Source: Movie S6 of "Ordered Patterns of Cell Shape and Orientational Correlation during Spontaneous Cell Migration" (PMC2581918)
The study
The authors film single Dictyostelium discoideum cells moving without any chemoattractant or nutrient, in vegetative and starved states, and analyse statistically how cell outline and movement change over time. They also compare wild-type cells with cells in which PI3-kinase and/or PTEN is inactivated.

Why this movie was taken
It is one of several example recordings of untreated wild-type cells, here a starved one. Wild-type cells (AX-2 strain) were washed and kept in phosphate buffer without nutrient for 6-7 h, then filmed at low density at about 22 °C. Single panel, phase contrast, 20x objective, greyscale; no fluorescent marker is used, so brightness reports optical contrast only, not a protein. Images were recorded at one per second, with recordings of about 500-600 s; the file has 300 frames, so its exact frame interval and the period covered are unsure. No clock, scale bar or label is visible in the frames supplied.

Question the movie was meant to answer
How do the shape and position of a single starved cell change over time when no external cue is given?

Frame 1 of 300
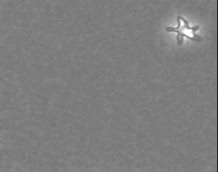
A single starved Dictyostelium amoeba is probing several directions at once, with no evident front or rear. It bears about five arms around a small body: two slender, blunt ones, a broader tapering one, and two shorter ones close together on the opposite side from the slender arm that reaches furthest out. The dark arms are probably thin and pressed near the substrate, while the very bright centre suggests that most of the cytoplasm and the nucleus are heaped there, since thick regions can turn bright in phase contrast.

In Dictyostelium generally, Arp2/3-driven actin polymerisation pushes pseudopods out, while myosin II contracts the cortex, retracts losing arms and pulls up the rear. Ras and PI3-kinase, which makes PIP3, promote protrusion; PTEN removes PIP3 and tends to act along the sides and back. Six to seven hours of starvation switches on the aggregation programme, including cAMP receptors, and usually makes cells more elongated and polarised.

With no chemoattractant supplied, the experiment asks whether this machinery can order shape and movement by itself. A still frame cannot tell which arms are growing or retracting; my guess is that they compete, and that the cell will move only if one side wins.

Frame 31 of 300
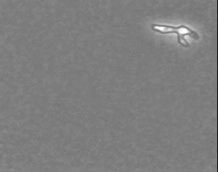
The cell is breaking its symmetry without any external cue: one arm is winning and the cell is drawing out along it. The slender arm that already reached furthest advances first as a thin tip, mostly before frame 16. It then nearly stops lengthening while its shaft widens and brightens, so cytoplasm is probably flowing in behind the tip. Actin polymerisation likely drove the tip out, with cortical contraction helping to push the contents forward.

Meanwhile, one short arm opposite is gone by frame 11, and the broad arm shrinks to a bump. A speck left briefly beyond the broad arm may be a bit of membrane still stuck to the substrate. These losses fit the competition guessed earlier, though myosin II retraction and shared limits on actin or membrane could both explain them.

Polarity is incomplete. The side arm persists, its end turning toward the rear, and the thin opposite arm barely moves, probably still adhering. So far the cell has mainly stretched, not travelled.

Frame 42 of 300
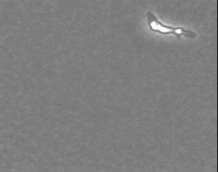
The cell is becoming more clearly polarised, and it steers by growing a new pseudopod beside its stalled tip. A low bump appears on the flank just behind the tip by frame 33, thickens into a dark cap by frame 37, then shoots out between frames 38 and 42 at a steep angle to the body. Local actin polymerisation is the likely driver. A pressure-driven bleb could also explain the rounded knob at frame 40, and phase contrast cannot separate the two. With no cue supplied, the turn probably arises from the cell's own signalling fluctuations, biased toward the existing front.

Meanwhile the side arm shortens to a nub, most clearly after frame 35, probably pulled in by cortical contraction. The front half swells and brightens as the old central mass shrinks, so cytoplasm is still moving forward, perhaps including what the arm gave up. The thin rear arm has shifted only slightly and is probably still adhering, now as a tail.

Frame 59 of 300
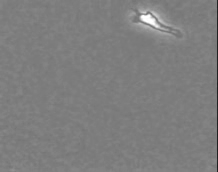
The cell has started to travel: the rear now comes forward by nearly as much as the front advances. The thin tail slips fastest between frames 42 and 45, then creeps, suggesting that some adhesions gave way and others still drag. Its small bright swelling drains by frame 48 and the side nub disappears, so the rear cytoplasm has probably been squeezed into the body, with myosin II contraction the likely force. Elastic recoil could also explain the first slip.

At the front, the steep pseudopod from the last turn fills with thick cytoplasm but stops advancing, and stays in place as a shoulder while the body moves past. Between frames 48 and 51 the cell pushes out a new rounded pseudopod on the flank beside it, which forks by frame 53 into two thin branches. This swings the front back toward the original axis. Such zigzagging is known in uncued Dictyostelium, and the fork probably reflects one active actin patch splitting in two. Neither branch has won yet.

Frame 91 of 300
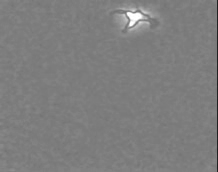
The cell now moves in two phases: the rear catches up first, then the front splits again. The long tail pulls in fastest between about frames 63 and 75, pauses, and slips again at 80-83, while the leading edge gains only about half as much ground by frame 80. Myosin II contraction probably drives this, with adhesion release setting its stop-and-go pace. The tail ends as a short, dark, broadened pad, perhaps thin cortex and membrane gathered at a spot that still adheres.

At the front, the two fork branches part. One swings outward from frame 64 and stands as a side pseudopod by 68-70, while the other fills with cytoplasm into a blunt front by about 74. The side pseudopod stays almost fixed on the substrate as the body passes, like the earlier shoulder, and shrinks from about frame 80 to a bump. In starved Dictyostelium generally, a Y-shaped split ends with one branch retracted (PMC2668753). By frame 86 the cell extends a thin arm forward from one corner and a second arm from the opposite flank. The first thickens and cytoplasm enters the base of the second by frame 91. Direction is undecided again, so polarity keeps its rear but repeatedly renegotiates its front.

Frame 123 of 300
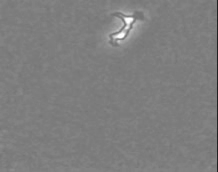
The cell settles its divided front by reversing an early lead. The forward arm fills with cytoplasm first, between frames 97 and 108, but its tip has stalled by about 98, as filling begins. The flank arm gains a dark knob by frame 102, shoots out by frame 107 and fills from about 109. By frame 116 the forward arm has drained to a thin strand, and by frame 123 cytoplasm stretches into the flank arm through a narrow neck, turning the cell sharply.

Filling an arm therefore does not commit the cell to it. Continued actin polymerisation at the flank tip probably decided the contest, with cortical contraction squeezing the loser's contents back. Competition for actin regulators, or simply pressure and limited cell volume, could explain why one arm drains as the other fills.

The tail pad comes forward in small repeated steps, at about frames 96-102, 108-112 and 116-121, with little movement after 112 and again after 121, so contraction probably overcomes a still-adhering pad bit by bit. The winning front is already throwing out small dark side projections at its tip, so another split may be starting.

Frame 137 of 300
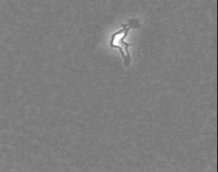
The expected split happens, and the cell turns sharply again by backing one of two sites at its new tip. By frame 128 cytoplasm fills the leading corner, which then stalls as a rounded shoulder, while a dark knob on the opposite corner grows into a finger. The finger advances steadily through frame 137, and cytoplasm starts entering its base from about frame 131-132, well behind the tip. Steady, empty-first growth suggests sustained actin polymerisation more than a bleb, which normally inflates abruptly and stops. A small spike at the finger's base appears by frame 130 but does not develop.

Behind it, the defeated forward arm shrinks to a nub by frame 128 and is carried along beside the tail, so a former front has joined the rear. The thick rear cytoplasm moves forward first, leaving the rear by about frame 128, and the tail pad slips afterwards, mainly between frames 130 and 135, probably as contraction overcomes adhesion. This turn has the same sense as the last, so zigzagging is not strict alternation; in starved cells generally, alternating splits outnumber same-side ones about three to one (PMC2668753).

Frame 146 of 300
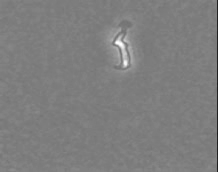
The cell commits to the finger: the thick central mass shrinks as cytoplasm streams past the bend and fills the finger almost to its tip, mostly by frame 143. A bright swelling gathers there by frames 145-146. The tip advances until about frame 141 and then nearly stalls, so filling again coincides with the end of forward growth.

As it stalls, the cell puts out a thin dark projection sideways from the tip, visible by frame 141 and longer by frame 145. Its gradual, empty-first growth again suggests actin polymerisation more than a bleb. It points to the side opposite the last turn, so it could swing the cell back, but it holds no visible thick cytoplasm yet.

At the rear, the defeated nub merges into the neck by about frame 141. The tail pad slides sideways rather than forward, somewhat faster after frame 143, as the bent body straightens. Tension along the contracting cortex is probably dragging this still-adhering pad into line with the new axis.

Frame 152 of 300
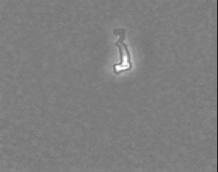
The cell takes the turn offered by its sideways projection, swinging back against the previous turn. Thick cytoplasm begins entering the projection's base by frames 147-148 and nearly reaches its end by frame 149. The projection hardly lengthens as it fills, but from frame 150 its end broadens into a blunt, two-cornered front that bulges toward the former direction of travel. This again fits actin polymerisation building a thin extension that is filled afterwards, though the late swelling could be partly pressure-driven.

The filling draws on the rear: the bright mass at the old bend drains by about frame 149, and thick cytoplasm shifts down the shaft toward the new front. Meanwhile, the tail pad slides sideways as well as forward until about frame 149, then mainly forward, at nearly twice its earlier forward pace. The neck shortens and kinks against the bend, which barely advances. Rear contraction probably drives both the flow and the slip, with weakening adhesion a likely reason for the acceleration.

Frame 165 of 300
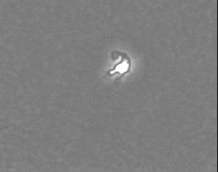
The cell gathers itself up, then divides its front again. Its rear collapses forward, with the tail pad slipping fastest between frames 156 and 159 and barely moving after 161. The front gains little meanwhile, so the long shaft disappears into a compact, very bright mass, probably thickened by displaced cytoplasm. Myosin II contraction and adhesion release likely drive this. The thin tail hooks to one side, perhaps buckling because the rear advances faster than the body ahead of it.

At the front, a thin rim forms by frame 154 and resolves into two projections by 156, consistent with one actin-rich region splitting. The projection on the side toward which the tail hooks lengthens until about frame 161, then stalls; cytoplasm enters its base by 163 and nearly reaches its tip by 165. Its rival lengthens late but stays thin. Because filling did not guarantee victory earlier, direction remains undecided, even though the filled arm leads.

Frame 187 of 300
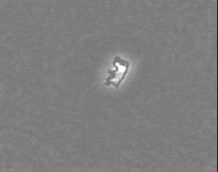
The cell again abandons the arm it filled first, and swings its front to the rival's side. After a near pause to frame 169, both projections pull back by 172. The filled arm becomes short and blunt, while the thin rival's far end disappears and thick cytoplasm fills a stub at its base by 171. So the original thin extension does not simply win; the cell rebuilds a front close to it. A thin new projection appears beside the stub by 174, and a broad, dark-rimmed front spreads out between 176 and 180, the fastest step. Renewed actin polymerisation probably drives this.

From 176 the filled arm shrinks into the flank, its contents probably squeezed back by contraction. Cytoplasm entering the new front stays mostly less bright than the rear mass, suggesting that the front spreads flatter. The hooked tail meanwhile shortens to a nub, moving forward only slightly.

By 187 the front has two corners, and a small dark projection extends from the flank beside the old arm, so direction is being contested again.

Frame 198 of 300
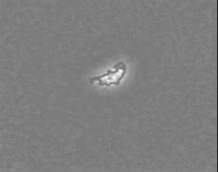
The cell turns sharply again, and it does so by building a new front between the two contending sites. By frame 189 a thin, dark sheet fills the notch between the small flank projection and the nearby front corner. It then extends as a tapering arm until about frame 196, swinging the cell back toward the side of the arm it had abandoned. The flank projection and both old corners stop advancing and remain as bumps along the sides.

Thick cytoplasm enters the arm's base from about frame 193 but has filled only roughly the first third by 198, as the tip slows. This repeats the earlier pattern of thin growth first and filling later, which fits local actin polymerisation with contraction supplying the flow.

The brightest rear mass dims as the body draws out along the new axis, so contents are probably moving forward. The rear nub moves forward only modestly and may still be adhering. This time the cell mostly reshapes and travels little.

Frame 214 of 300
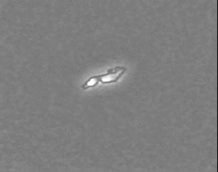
The cell commits to its new arm, and this time filling does not end the advance. The thin arm bends at its tip by frame 201 and stalls, until thick cytoplasm forms a distinct bright lobe inside it by frame 206. The lobe swells through frame 214 while the tip moves forward again, fastest after 209, ending in a small dark point. Pressure from rear contraction may have helped restart the tip, with renewed actin polymerisation extending it.

A narrow neck still separates the lobe from the main mass, so transfer is incomplete. The lower flank's bumps smooth out, fitting a tightening cortex or fading protrusive activity.

The hooked rear swings sideways into line with the new axis but gains little ground, drawing close to the upper flank bump, which stays almost fixed and may mark an adhesion. The cell therefore stretches more than it travels.

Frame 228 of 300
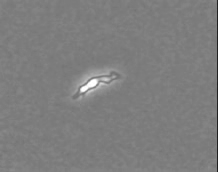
The cell now carries the turn through: its front advances first, then most of its thick cytoplasm follows through the neck. The small dark point at the tip becomes a knob by frame 219 and a thin finger by 221, then almost stops by 223. Thick cytoplasm enters its base during this growth and forms a second bright lobe by 226, which nearly joins the first by 228. This again fits actin polymerisation making a thin extension that contraction then helps fill. A tiny spike beside the finger's base may be a new protrusion site, still undeveloped.

The rear mass empties in two steps, at about frames 217-220 and again after 225, while the front brightens throughout. The constriction stays almost fixed on the substrate as cytoplasm passes, perhaps held by local cortical tension or adhesion.

The hooked rear closes its gap with the flank bump by about 219-221, folding a former side protrusion into the tail. The tail tip creeps forward, somewhat faster after 221, but this pad probably still adheres.

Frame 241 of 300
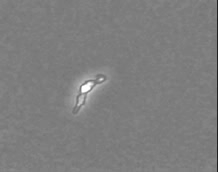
The cell abandons a leading finger and turns by promoting the tiny spike beside it. The spike lengthens by frame 230 while the finger starts to pull back, and by 232 a thin, dark sheet bridges their bases. This merges into one broad dark lobe by 235, recalling the earlier sheet that filled the notch between two sites. The lobe then narrows into an arm and advances steadily through 241. Thick cytoplasm enters its base only from about 237, again fitting actin polymerisation first and filling later. Its contents stay dimmer than the main mass, probably because the arm is thinner, and a constriction forms where it joins the body.

Behind, the two front lobes fuse by 230, while the older constriction behind them stays narrow and becomes the neck of the tail. The tail slips forward fastest until about 234, then creeps, as its neck drains. A little cytoplasm remains as a bright swelling in the tail, perhaps trapped because cortical contraction narrowed the neck before the tail emptied.

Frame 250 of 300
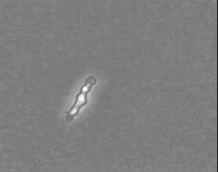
The cell now commits to its new arm: thick cytoplasm passes through the constriction and fills it, while the rear empties. Bright contents build up in the arm by frame 243 and nearly reach its tip by 250, as the former main mass shrinks steadily to a small bright bead. The constriction and the arm's flank corner stay almost fixed on the substrate, so the cell's contents stream past them, perhaps where local adhesion or a stiff cortex holds the shape.

As the arm fills, its tip restarts protrusion. A thin dark projection emerges sideways by frame 244, but by 249 a rounded dark knob forms beside it, closer to the existing axis, and leads by 250. Local actin polymerisation is likely, though the quicker knob could be partly a bleb.

The tail keeps creeping until about frame 247, then slides roughly twice as fast, swinging in line and shortening as its neck opens and its swelling dims. The cytoplasm thought trapped there was therefore only delayed, probably until contraction overcame adhesion.

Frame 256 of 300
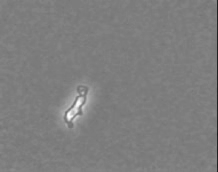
The cell is in its catch-up phase: the rear comes forward faster than the front, so the whole body shortens and thickens. The tail advances at a fairly even pace throughout, rather than in a single slip, which suggests that contraction is now pulling through its adhesions continuously. The bead of cytoplasm in the rear neck fades by frame 253, and the two bright masses ahead of it, one in mid-body and one near the front, join by 255-256. Myosin II contraction probably drives both. The constriction just ahead of the bead tightens into a narrow waist beside the tail pad by 255, leaving behind it a small bright speck that may be a remnant of the bead's cytoplasm.

At the front, the knob creeps forward without ballooning, which weakens the bleb reading. Thick cytoplasm fills in behind it, and the sideways projection is absorbed into a shoulder as the end widens. On the opposite side, the corner left where the arm's tip lay before the sideways projection took over sprouts a small dark point at 255-256, while the older flank corner behind it smooths away. The point is probably new actin polymerisation at a former tip, although it may yet fade as other small flank projections have.

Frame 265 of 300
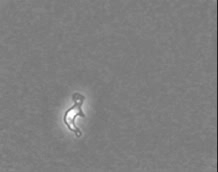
The cell keeps translocating while it turns, with front and rear now covering similar distances. The leading knob bends toward the side bearing the flank point, fastest between frames 257 and 261, then lengthens along the new direction. Its dark, thin start again fits local actin polymerisation. Thick cytoplasm moves into its base and reaches further along by frame 265, when a small bright bead sits in the tip. That bead could be arriving cytoplasm or a vesicle; without a label the two cannot be told apart.

The flank point lengthens only until about frame 259, then stalls as a thin spike without visible thick cytoplasm. It stays nearly fixed on the substrate, so it probably still adheres, while the flank between it and the new arm bends into an arc.

The tail pad keeps advancing steadily, and the body ahead of it drains and narrows into a neck. This supports continuous contraction and adhesion release, with the displaced cytoplasm probably feeding the turn.

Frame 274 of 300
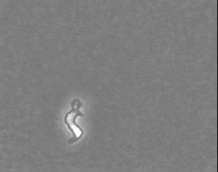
The cell commits its contents to the new arm while already turning its front back the other way. Thick cytoplasm reaches the arm's tip region by frame 267 and merges with the small bead there, so the bead was probably arriving cytoplasm rather than a vesicle. The arm then widens and brightens through frame 274 as the middle of the body dims, showing that the thick contents have moved forward. Contraction behind probably drives this flow.

At the tip, a dark cap appears by frames 267-268, bends away from the flank-point side by 269 and lengthens steadily through 274. It contains no visible thick cytoplasm, again fitting actin polymerisation ahead of filling. The old tip stays behind as a blunt corner, so this is another zigzag.

The tail pad keeps advancing steadily and narrows, losing its corners, probably as contraction and adhesion release continue. The flank spike remains almost fixed and thins slightly, suggesting a failed protrusion that still adheres.

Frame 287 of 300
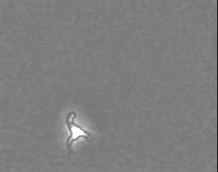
The cell splits its front again: the old blunt corner, left behind at the last turn, starts protruding and now competes with the dark cap. The cap swings forward and lengthens fastest between frames 278 and 281, then slows. By 281 a small dark projection emerges from the corner, lengthening again by 287. A stalled corner can therefore become active once more, probably through renewed local actin polymerisation. The thick mass spreads into a triangle between the two arms. By 287 cytoplasm tapers well into the corner arm but only enters the other's base; earlier reversals show that this does not settle the direction.

The tail keeps advancing, about as far as the leading tip overall and fastest at about 279-285. It speeds up as the failed flank spike goes: that spike shrinks to a nub by 278 and is gone by 281, apparently absorbed as the rear reaches it, so any adhesion there was temporary and its loss may have eased the rear forward. Small bright swellings appear in the tail from about 280 and dim by 287, perhaps cytoplasm briefly trapped during contraction, although vesicles are possible.

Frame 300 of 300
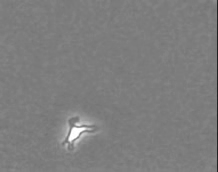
The cell ends with its front still undecided: one arm gains length while the thick cytoplasm increasingly leans toward its rival. The corner arm extends fastest between frames 287 and 289, then mainly swings away from the other arm until about 296, with bright contents tapering only partway in. The former cap arm barely advances, yet thick cytoplasm pushes into its base from 291. By 296 a small dark projection has emerged beside that base and it lengthens slightly by 298, so this arm is probably starting a new actin-driven split.

The tail shortens mainly until about 292, then hardly moves, losing its bright swelling by about 291 and becoming a hooked, dark pad. Contraction has probably squeezed its contents into the body, which favours trapped cytoplasm over vesicles. Otherwise little changes from 296 to 300.

Across the movie, this uncued cell repeatedly splits its front, reassigns its contents and draws its rear forward. It therefore needs no supplied gradient to polarise or turn, although phase contrast cannot show whether PI3-kinase or PTEN guides these choices.

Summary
The cell moves by growing thin protrusions, moving thick cytoplasm into some of them, and drawing its rear forward. Actin polymerisation probably drives the protrusions and myosin II contraction the flow and retraction; neither is labelled. It begins with about five arms and no clear front (frame 1), stretches along one by 31, and is travelling by 59. Its front then repeatedly splits and turns. It reverses the early winner at 107-123, turns again at 128-152, then gathers into a compact mass by 165. A filled arm is abandoned by 176-187 and a new front grows between two sites from 189. The cell elongates and turns through 198-250, when thick contents fill the new arm. The rear catches up at 250-256, and turning continues to 274. From 281 an old corner competes with the leading arm, a contest unresolved at 300. The tail alternates between creeping and faster slips (about 63-75, 80-83, 156-159, 229-233, 247-257 and 279-285), suggesting that adhesion limits retraction.

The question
For this one cell, the movie answers clearly in description and only partly as a general rule. Without a supplied cue, its shape cycles between branched (1, 300), bent and stretched (123), compact (165-175) and elongated (42, 228-250). The long axis does not hold one direction: its outline loses memory of its orientation over about 50 frames, then tends weakly to lie across its earlier direction some 70-80 frames later. By the same measure, the companion starved cell in Movie S4 keeps its axis throughout, so starvation does not impose one pattern. Position shifts by about 3.7 mean body lengths, along a fairly persistent, curving path (net distance about three quarters of path length) despite sharp local turns. The rear keeps its identity from about 31, while the front is repeatedly replaced, so polarity persists but direction changes. One cell cannot establish a statistical order, and the uncertain frame interval rules out reliable speeds or periods. The movie also cannot test PI3-kinase or PTEN.

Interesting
1. Filling an arm does not commit the cell. Filled arms lose at 107-123 and 165-187, so sustained protrusive activity at the tip may matter more than where the cytoplasm goes. I am fairly sure of the sequence, unsure of the cause. Film an F-actin reporter with a cytoplasmic volume marker, and repeat in myosin II-null cells.

2. Contests can be settled by merging. Thin sheets fill the notch between two sites at 189 and 232, and a new front grows there, so neighbouring actin patches may fuse rather than only compete. Moderately sure, from two cases. Image active Ras, PIP3 and F-actin by TIRF, over many cells.

3. Some structures stay fixed while the cell passes, including a shoulder and a side pseudopod (48-91), one constriction (214-228), a second one further forward (241-250) and a flank spike (259-274). They may be adhesions or stiff cortex; the near-fixed position is fairly clear, the mechanism a guess. Interference reflection microscopy, traction measurements and less adhesive surfaces could separate these.

